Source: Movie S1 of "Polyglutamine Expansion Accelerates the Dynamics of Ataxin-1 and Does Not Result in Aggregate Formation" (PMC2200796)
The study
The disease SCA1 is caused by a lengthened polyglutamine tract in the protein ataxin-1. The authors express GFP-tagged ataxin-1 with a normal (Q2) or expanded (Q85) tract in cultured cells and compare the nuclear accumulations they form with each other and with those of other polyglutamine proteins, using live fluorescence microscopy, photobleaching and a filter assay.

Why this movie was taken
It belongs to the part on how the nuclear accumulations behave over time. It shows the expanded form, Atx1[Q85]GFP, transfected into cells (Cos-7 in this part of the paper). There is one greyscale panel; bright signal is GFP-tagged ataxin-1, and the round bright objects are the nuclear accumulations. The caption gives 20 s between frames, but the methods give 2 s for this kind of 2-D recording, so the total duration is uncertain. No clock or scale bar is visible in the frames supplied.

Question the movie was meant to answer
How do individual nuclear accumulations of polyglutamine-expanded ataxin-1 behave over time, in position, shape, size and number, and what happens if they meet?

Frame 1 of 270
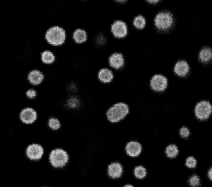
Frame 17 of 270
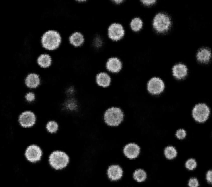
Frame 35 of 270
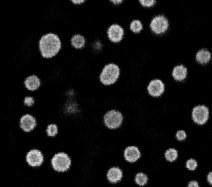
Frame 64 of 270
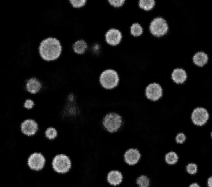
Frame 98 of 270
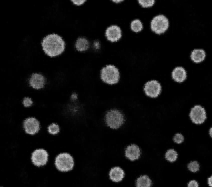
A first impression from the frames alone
Polyglutamine-expanded ataxin-1 bodies coalesce and round up like viscous liquid drops. Seen in frames: two bodies touch, form a neck, fill it and relax towards a circle, leaving one wider body that is not clearly brighter. By eye, product diameters are close to what conserved volume predicts. Established knowledge: solid amyloid-like inclusions should stick and keep their outlines. Inference: most of the Q85 protein here is mobile enough to flow, so the long tract alone does not make the bodies rigid at this stage. Several events in one probable nucleus make this more than a single curiosity.

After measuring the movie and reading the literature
Disease-form ataxin-1 bodies merge like droplets
In one film, three of four close pairs of round bodies made of the disease form of ataxin-1 joined and rounded up into a single larger body as soft drops do, which is what the film was published to show; the fourth pair stayed side by side and moved apart.

Three things cannot be tested here: whether the partners' molecules mix, their shape in depth, and how normal-length ataxin-1 or a solid aggregate would behave, because this is the paper's only movie.

What is seen is clear. Of four close pairs of GFP-tagged ataxin-1 bodies with 85 glutamines, three touched, formed a neck, filled it and rounded up, at frames 22-23, 26-27 and 170-171. A body already elongated at frame 1 also rounded. In the three pairs aspect ratio fell from 1.84-2.25 to 1.02-1.12, while unfused bodies stayed near 1.04-1.06.

The fourth pair, in the upper field, counts against any claim that every meeting ends in fusion. A large dim body and a small bright one sat side by side for about 100 frames with a faint bridge, then moved apart. The large one was out of focus, so they may never have touched in depth.

Overlap in depth does not explain the three fusions: brightness did not add. Products were 3-7% wider than volume conservation predicts, though narrower than flat merging would give. Rounding also slowed towards its end. So the bodies are soft and flow, but the movie does not establish a simple viscous liquid.

The main interpretation is the paper's own. It reports fusion with this movie, times 11 expanded against 9 normal-length fusions, adds photobleaching and a filter assay, and concludes that these bodies are not aggregates. I opened all four figures; Figure 4 concerns shuttling. Figure 2B seems to be the central pair of this movie. PMC6994494 later called such bodies liquid protein/RNA droplets that fuse rapidly.

Two side results remain. Matching Figure 2B by eye gives about 10 s per frame, unlike the caption (20 s) or the methods (2 s). And one of three complete fusions, the late lower-left one, was slow: from aspect ratio 1.6 to 1.2 it took 23 frames against 5 and 5, with a lasting slight elongation. Product size and a changed frame interval do not explain it; confinement, ageing and light damage are untested. Its parents and one other product were also slightly oval, and the paper's range of fusion times covers it, so it is only a lead.

Verdict: the observation is real, its broad reading is right, and it is the published message of the movie.

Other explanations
1. Tilting or overlap in depth (about 3%). For: 2-D movie with focus change (body A fades from about 110 to 76); the fourth pair may be such a near-overlap and did not fuse. Against, for the three fusions: no added brightness, filled neck, lasting round product.
2. Solids that only stick (below 1%) for the three fusions. Against: AR falls from about 2 to 1.02-1.12.
3. Visco-elastic or ageing material rather than a simple liquid (open, perhaps 30%; a refinement of the main explanation). For: the late slowing, D's slow and incomplete rounding. Against: B and C end near the noise of unfused bodies.
4. Blurred apparent contact: central-pair gap bridged at 34-60 before contact, frames 18-26, so touch times are uncertain by several frames; it cannot make the later rounding.
5. For D alone: product size (radius 12.5 px against 11.9 for B) does not explain it; partner inequality does not, as near-equal pair C was fast; a changed frame interval is unlikely (lag-10 residual motion 0.66 early, 0.63 late). Confinement, ageing and light damage stay open.

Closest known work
PMC2200796 (opened, source): the same movie, fusion and rounding, and the same conclusion that Q85 bodies are not static aggregates. It scores fusion as one touch-to-round time.
PMC6994494 (opened, passages only): nearest other paper. GFP-ataxin-1[85Q] bodies in Neuro-2a cells are called liquid protein/RNA droplets that fuse rapidly and re-shape into one sphere; ataxin-1[30Q] also fuses; stress or ATP depletion slows exchange (hydrogel). I saw no per-event aspect-ratio fit in the passages read. It cites Stenoien 2002 (not opened) for fast- and slow-exchanging bodies.
Not opened, abstracts only: PMC12254321 and PMC8613291 (chromatin and condensate or nucleolar fusion), PMC8514506 (visco-elastic fusion dynamics).
Left as new: only the descriptive numbers for this movie and one slow event; nothing new about the finding itself.

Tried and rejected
My earlier statement that every contact fused: withdrawn after searching for close pairs; a fourth pair sat close for about 100 frames and separated. Overlap in depth for the three fusions. Threshold dependence. Product size and partner inequality as the cause of D's slowness. Changed frame interval (a modest test, since short-lag motion is partly localisation noise). Frame intervals of 2 or 20 s (do not fit Fig 2B, by eye; the figure file was not available to the script).

